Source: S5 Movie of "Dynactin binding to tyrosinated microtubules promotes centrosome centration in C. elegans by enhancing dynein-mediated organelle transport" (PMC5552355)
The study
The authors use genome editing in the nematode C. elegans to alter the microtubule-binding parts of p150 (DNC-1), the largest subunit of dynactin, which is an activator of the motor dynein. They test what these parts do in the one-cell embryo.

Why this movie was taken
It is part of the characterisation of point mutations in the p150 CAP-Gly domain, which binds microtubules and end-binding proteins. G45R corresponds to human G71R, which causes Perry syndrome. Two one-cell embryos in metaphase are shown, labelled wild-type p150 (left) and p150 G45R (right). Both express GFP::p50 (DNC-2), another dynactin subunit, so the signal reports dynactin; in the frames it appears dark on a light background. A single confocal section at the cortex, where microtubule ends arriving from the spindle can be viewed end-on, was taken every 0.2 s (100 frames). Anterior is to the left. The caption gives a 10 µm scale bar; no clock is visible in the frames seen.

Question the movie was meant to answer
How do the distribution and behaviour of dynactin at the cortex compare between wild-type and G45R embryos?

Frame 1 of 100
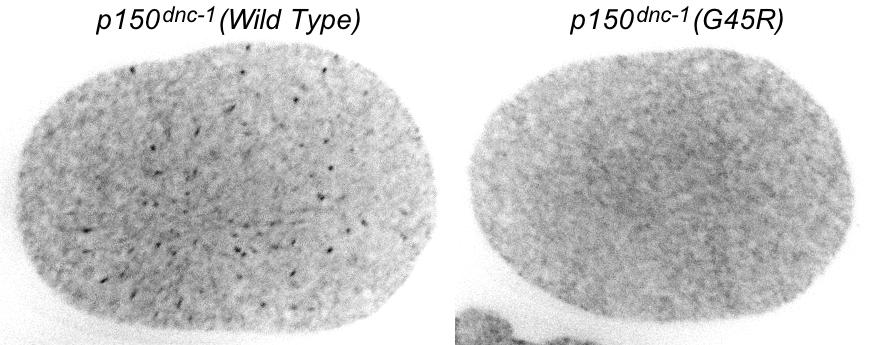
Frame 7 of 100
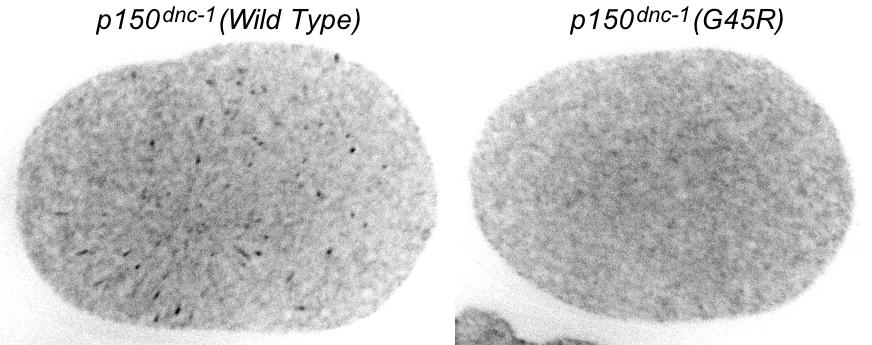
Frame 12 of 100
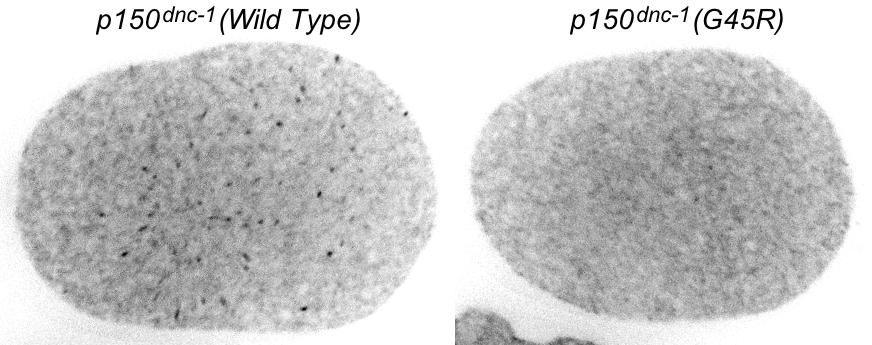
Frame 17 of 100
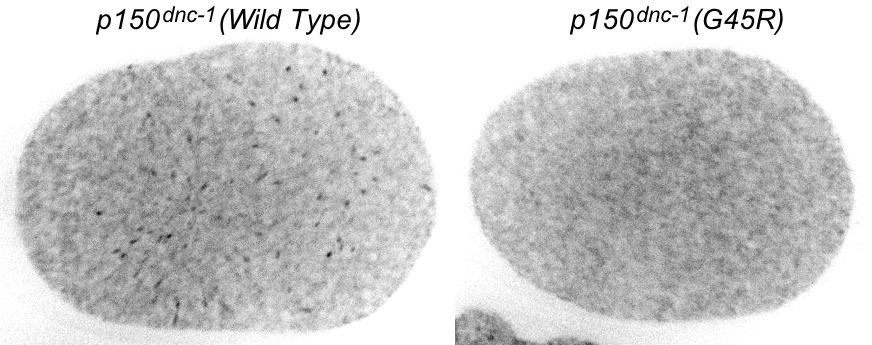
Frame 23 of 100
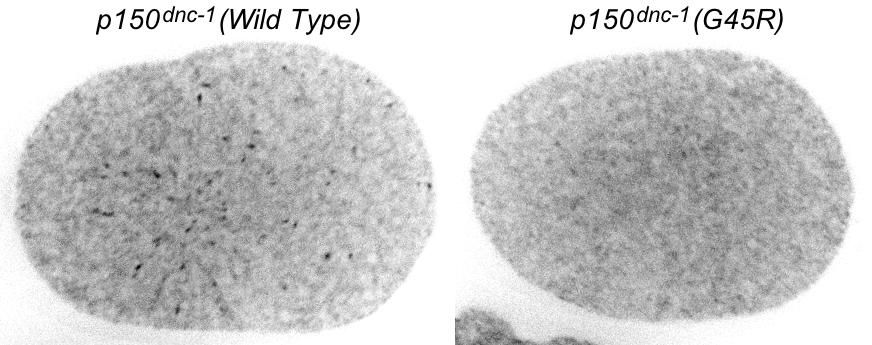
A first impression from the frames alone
One posterior dynactin focus persists for the whole 20 s and drifts only slightly. Seen: a compact strong focus stays at almost the same site in every sampled frame, drifting a little over a micron, while neighbours come and go within seconds. Established: dynein is anchored at this cortex through LIN-5, and force is stronger on the posterior side. Inference: this may be cortex-anchored dynein-dynactin, a stably captured microtubule end, or an aggregate of GFP::p50. Its rarity argues against it being the usual anchoring state.

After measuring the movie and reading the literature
One dynactin spot outlasts all others
In one normal worm embryo, a single bright dot of dynactin, a helper of the motor dynein, stays lit for the whole 20-second movie while every other tracked dot is gone in under ten seconds; what the dot is remains untested.

First, what cannot be tested: the movie has one colour, one plane and no bleaching step, so what the focus is made of, and whether it is anchored or pulls on microtubules, cannot be settled.

What is seen is firm. Dynactin dots at the wild-type cortex mark arriving microtubule tips and are brief. One of 727 tracked dots, on the posterior flank, is there in all 100 frames, with no gap, never below 7.8 times noise, and no step above 1.2 px. The next longest lasts 4.0 to 9.4 s depending on threshold, and this dot has the highest mean contrast of 540 tracks. The first reader's observation is confirmed. Of the two refuting tests proposed, gaps at full rate were looked for and not found; photobleaching cannot be run.

It is not the usual state. The authors measured 1.50 s for the same marker, with a histogram ending near 7 s, and dynein populations of 0.66 and 1.66 s are published. Rarity is therefore supported; cause is not.

I favour a particle (p50 cluster, loaded organelle or autofluorescent granule). Its net drift resembles that of a neighbouring vesicle and local texture, and distant vesicles did not follow. But this is modest: over 2-s steps the match is weak (r about 0.3), and in mid-movie the focus moved opposite to local texture in y. Its slow average speed is no evidence either, since the first 10 s are within the range of other dots.

Repeats are mixed. Of 8 GFP::p50 embryos, 2 have such a dot: this one and an F26L embryo in central view, where it lasts all 23.4 s although tip tracking is largely lost. The like-for-like control went against it: the S4 wild-type cortex has nothing beyond 7 s. The two mutant cortical views have none. A dynein heavy chain dot persists in the two-cell S2 movie, which keeps a real motor cluster open at about 22%.

p50 clustering is known in a fungus on overexpression, but here the gene is tagged at its own locus. In the passages and figures I opened, the source paper does not report the dot, and eight searches found no match. What remains new is one long-lived focus in one embryo; interest is low. Deciding tests: an untagged control, dynein and microtubule markers, and photobleaching of the dot.

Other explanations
1. Unusually stable cortex-anchored dynein-dynactin cluster, about 22%. For: cortical plane, posterior side; a DHC-1::GFP dot near the AB edge in S2 keeps SNR at least 4.9 for all 147 frames, though a stricter tracker found it in two pieces, frames 1-48 and 95-143, and strain, stage and plane differ. Against: cortical dynein populations of 0.66 and 1.66 s (PMC13340844), although such fits would not exclude one rare event; absent from the S4 wild type; moves about 1.5 um. LIN-5 dependence untested.

2. Stably captured microtubule end, about 10%. For: neighbours are tips. Against: EBP-2 and p50 residency 1.67 and 1.50 s, axes ending near 7 s; none of 726 other tracks reaches 10 s. No microtubule marker, so not excluded.

3. Successive tips at one site, about 5%. Against: no gap, SNR above 7.8, no jump above 1.2 px. Seamless replacement within the spot is not excluded, since brightness fluctuates and clips.

4. Optical or file artefact, about 3%. Against: it moves while the embryo does not, is compact, and no consecutive frames are identical.

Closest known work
Nearest: PMC5552355 (source, opened by passage) - same marker, stage and plane; mean residency 1.5 s; nothing near 20 s plotted. What is left as new is only one focus of at least 20 s in one wild-type embryo.
PMC13340844 (opened by passage): C. elegans zygote; cortical dynein populations of 0.66 and 1.66 s. Same cortex and motor; no event near 20 s in the passages read.
PMC13251980 (opened by passage): excess p50 makes Arp11/p50 clusters, without p150, in Aspergillus. Shows p50 can cluster; organism and overexpression differ.
PMC13016606 (opened by keyword, no match): tagged p50 and DHC in human cells; not usable as precedent.
PMC2924899 (title and opening only): cortical pulling sites seen as membrane invaginations; a different readout.
Eight searches of titles and abstracts; cortical dynein tracking papers outside the open collection may be missed.

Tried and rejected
Stage drift, fixed pixel, repeated frames: rejected. Chance linking and a relay with gaps: rejected. Speed as evidence for a particle: withdrawn, because long tracks bias net speed down and the first 10 s are within the normal range. Pure passive carriage by flow: not supported at short times. Bleaching: unusable, background does not fall (64 to 69 grey levels) and the spot clips at black. One vesicle trace ran off the embryo and was discarded. A lenient tracker gave 100-frame tracks even in G45R, so it fails its own control and is not used either way. In S3 the long tracks on the spindle are spindle/kinetochore signal and were ignored. In S2, 2 of 60 rim null tracks also persisted, both seeded within about 12 px of the reported dot and probably the same object; the next reached 0.62 of frames.

